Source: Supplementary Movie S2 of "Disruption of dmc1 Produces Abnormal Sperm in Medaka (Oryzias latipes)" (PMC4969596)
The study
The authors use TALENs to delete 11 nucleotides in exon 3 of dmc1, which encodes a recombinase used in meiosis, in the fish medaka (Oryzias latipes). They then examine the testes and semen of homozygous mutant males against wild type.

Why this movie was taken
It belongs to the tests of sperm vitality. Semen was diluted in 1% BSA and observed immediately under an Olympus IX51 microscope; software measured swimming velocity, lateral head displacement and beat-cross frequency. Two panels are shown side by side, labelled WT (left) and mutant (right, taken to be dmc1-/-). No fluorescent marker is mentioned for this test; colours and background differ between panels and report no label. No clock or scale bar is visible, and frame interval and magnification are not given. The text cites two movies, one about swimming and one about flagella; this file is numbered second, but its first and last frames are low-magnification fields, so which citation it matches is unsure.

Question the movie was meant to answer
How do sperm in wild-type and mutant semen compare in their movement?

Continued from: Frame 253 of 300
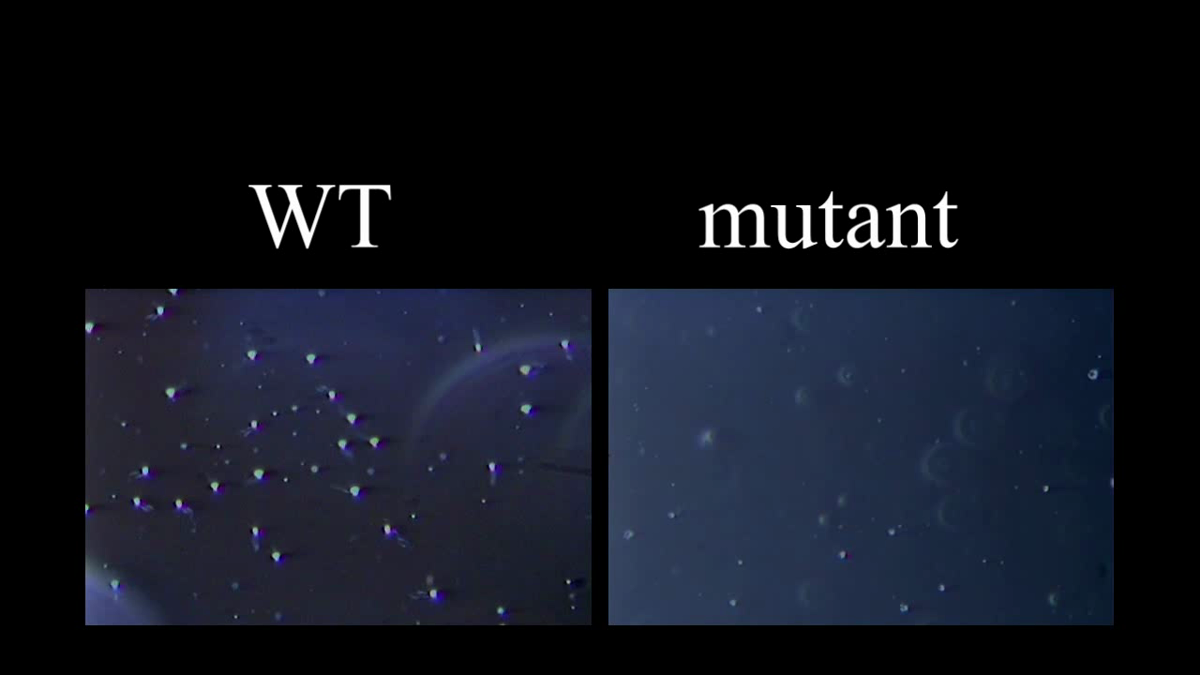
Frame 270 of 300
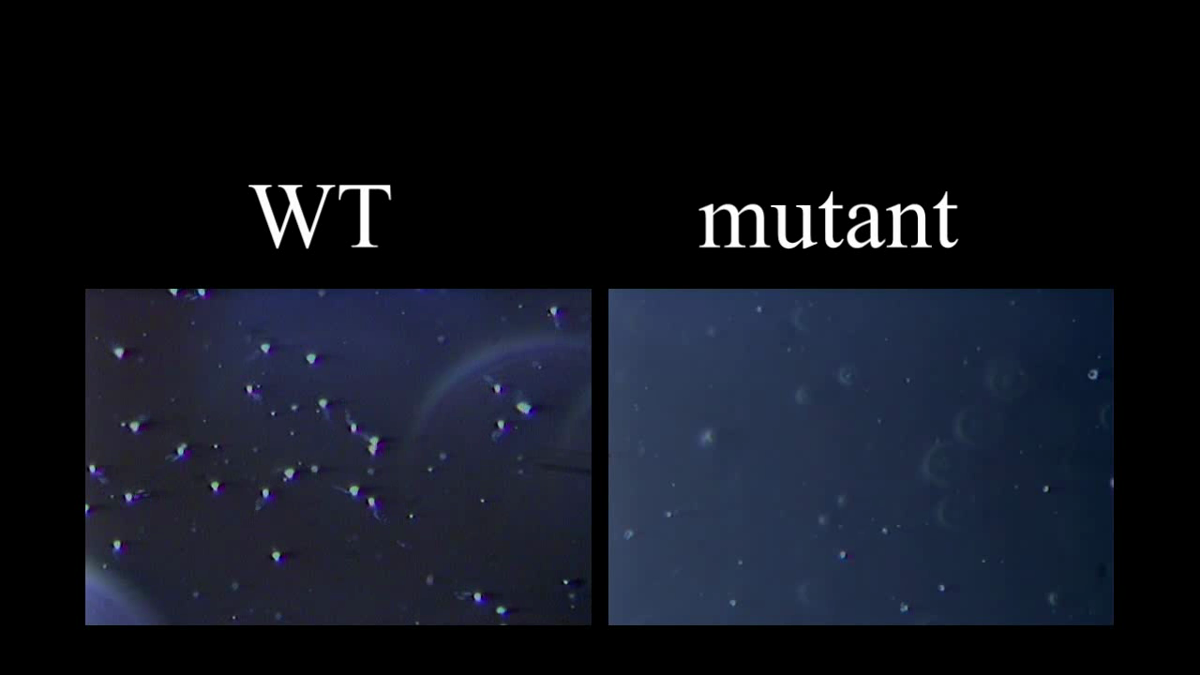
Wild-type sperm each curve by their own beat, and now both turning senses appear among near neighbours. The circling cell climbs toward a row of tiny particles, then bends away to the other side without displacing them, its flagellum swinging through the arc to stay behind the head. A second below it bends the same way, while a third nearby turns in the opposite sense. Shared flow cannot do this; uneven bending or guidance by the glass could.

Two other swimmers close nearly head-on, flagella trailing on opposite sides, but have not yet met. Two more each end overlapping a fixed head, too recently to say whether they will pass or stick. Active cells cover roughly two to four head-widths, so thrust is holding up.

In mutant semen, the two tailed cells again creep the same way, the faster by about four-fifths of a head-width and the slower by about two-fifths, while most neighbours stay put. Their steady pace and earlier independent turns favour feeble thrust; this stretch alone would not separate it from local drift.

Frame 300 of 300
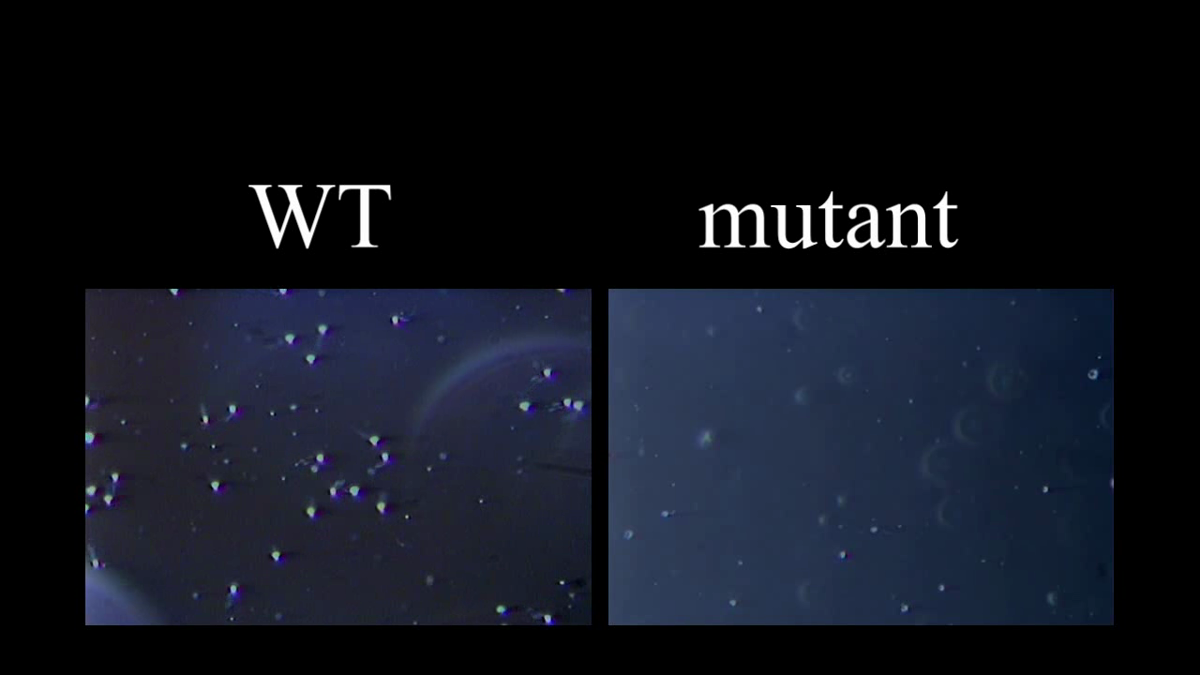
Wild-type sperm are still driven by strong flagellar thrust at the end of the movie, and the two that had reached fixed heads swim on instead of sticking. A third sperm climbs to another fixed head, overlaps it and leaves on the far side without moving it. Two cells on different courses pass closely: the circling cell turns down as its flagellum swings round behind it, completing about its fourth lap, while the other continues upward. Active cells travel about six to eight head-widths over this longer interval, so the pace is unchanged. In medaka sperm activated in an isotonic medium, motility falls by only about 30% in half an hour [PMC11208518], so lasting thrust is expected in so short a record.

In mutant semen, one tailed cell moves steadily by about a head-width, a similar pace to before, and the other by less than half, each leaving its projection behind. Most neighbours stay put and a few tiny particles wander in other directions, which favours weak flagellar thrust over shared drift, although no beat is resolved. Mutant semen therefore has few likely sperm, at best feebly motile. That fits defective spermatids after faulty meiosis, but the movie cannot show whether flagellar structure or energy supply fails.

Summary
Each wild-type sperm is driven by one flagellum, whose dynein motors use ATP to bend the axoneme and push the head forward. Already by frame 12, many cells swim independently with flagellar streaks trailing, and the typical pace of active cells does not change to frame 300. They turn in both directions (frames 57, 138 and 181) and mostly meet and pass without lasting attachment (109, 217–229), although one pair travels together from about 157 to 181. About seven heads stay fixed, probably stuck or inactive.

Mutant semen holds fewer, uneven particles, most of which barely move. Three tailed cells, most likely sperm, creep head first from the start. One travels about eleven wild-type head-widths in a gently curving line by the end, at about one sixth of the typical wild-type pace. A second ends about five head-widths away at about a tenth of that pace, turning repeatedly. A third leaves the field near frame 93 after about four head-widths. Dmc1 acts in meiotic recombination, long before flagella form, so weak motility is probably an indirect result of abnormal sperm formation. No clock is shown, so absolute speeds cannot be given, and the ratios assume that both panels share frame rate and magnification.

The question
Wild-type semen contains many vigorous, progressive swimmers; mutant semen shows few likely sperm, and the best three move feebly. The movie answers this clearly as a qualitative comparison of these two samples, but only partly for the genotype. Frames 12–48 show wild-type propulsion, frames 138 and 181 show independent turning, and frame 300 shows that it persists. For the mutant, frames 1, 57, 123, 217 and 300 together show slow net travel by tailed cells while most neighbours stay put. The companion Movie S1, at lower magnification, agrees: about 25 bright bodies in the mutant field against 120–140 in wild type, several of them moving slowly in different directions. Heads look about twice as wide here as in S1, so this file is probably the flagellum movie. Uncertain dilution, possible debris and no scale still prevent firm estimates of sperm count or motile fraction. The cause is not shown.

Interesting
First, the two mutant cells that stay in view change heading, and their projections swing round to stay roughly behind: compare frames 36, 93, 204 and 300. Fixed neighbours move far less, so drift is unlikely. Some mutant spermatids therefore build a flagellum that works weakly. I am fairly confident, though the beat is not resolved. High-speed imaging could resolve it; ATP assays and reactivation of demembranated sperm with ATP could separate energy failure from axonemal defects.

Second, one wild-type sperm apparently swims in circles throughout, always turning the same way: about four laps, each about seventy frames long and six head-widths across (frames 21, 93, 157, 229 and 300). It keeps its turn through meetings with other cells and near tiny particles, so contact is not the cause. I infer its identity through two overlaps from its unbroken arc. In other sperm, an asymmetric, planar beat gives circular paths [PMC8249298], and raised calcium makes zebrafish sperm beat asymmetrically [PMC11178939]. Neighbours turning the other way show that flow is not responsible. Three-dimensional tracking at different distances from glass, with calcium manipulated, could separate surface guidance from beat asymmetry.

Third, mutant semen contains bodies of uneven size and appearance, present from frame 1. These could include malformed or abnormal-ploidy sperm, but focus and debris make my confidence low. DNA staining with flow cytometry, plus flagellar tubulin staining and electron microscopy, would identify them.

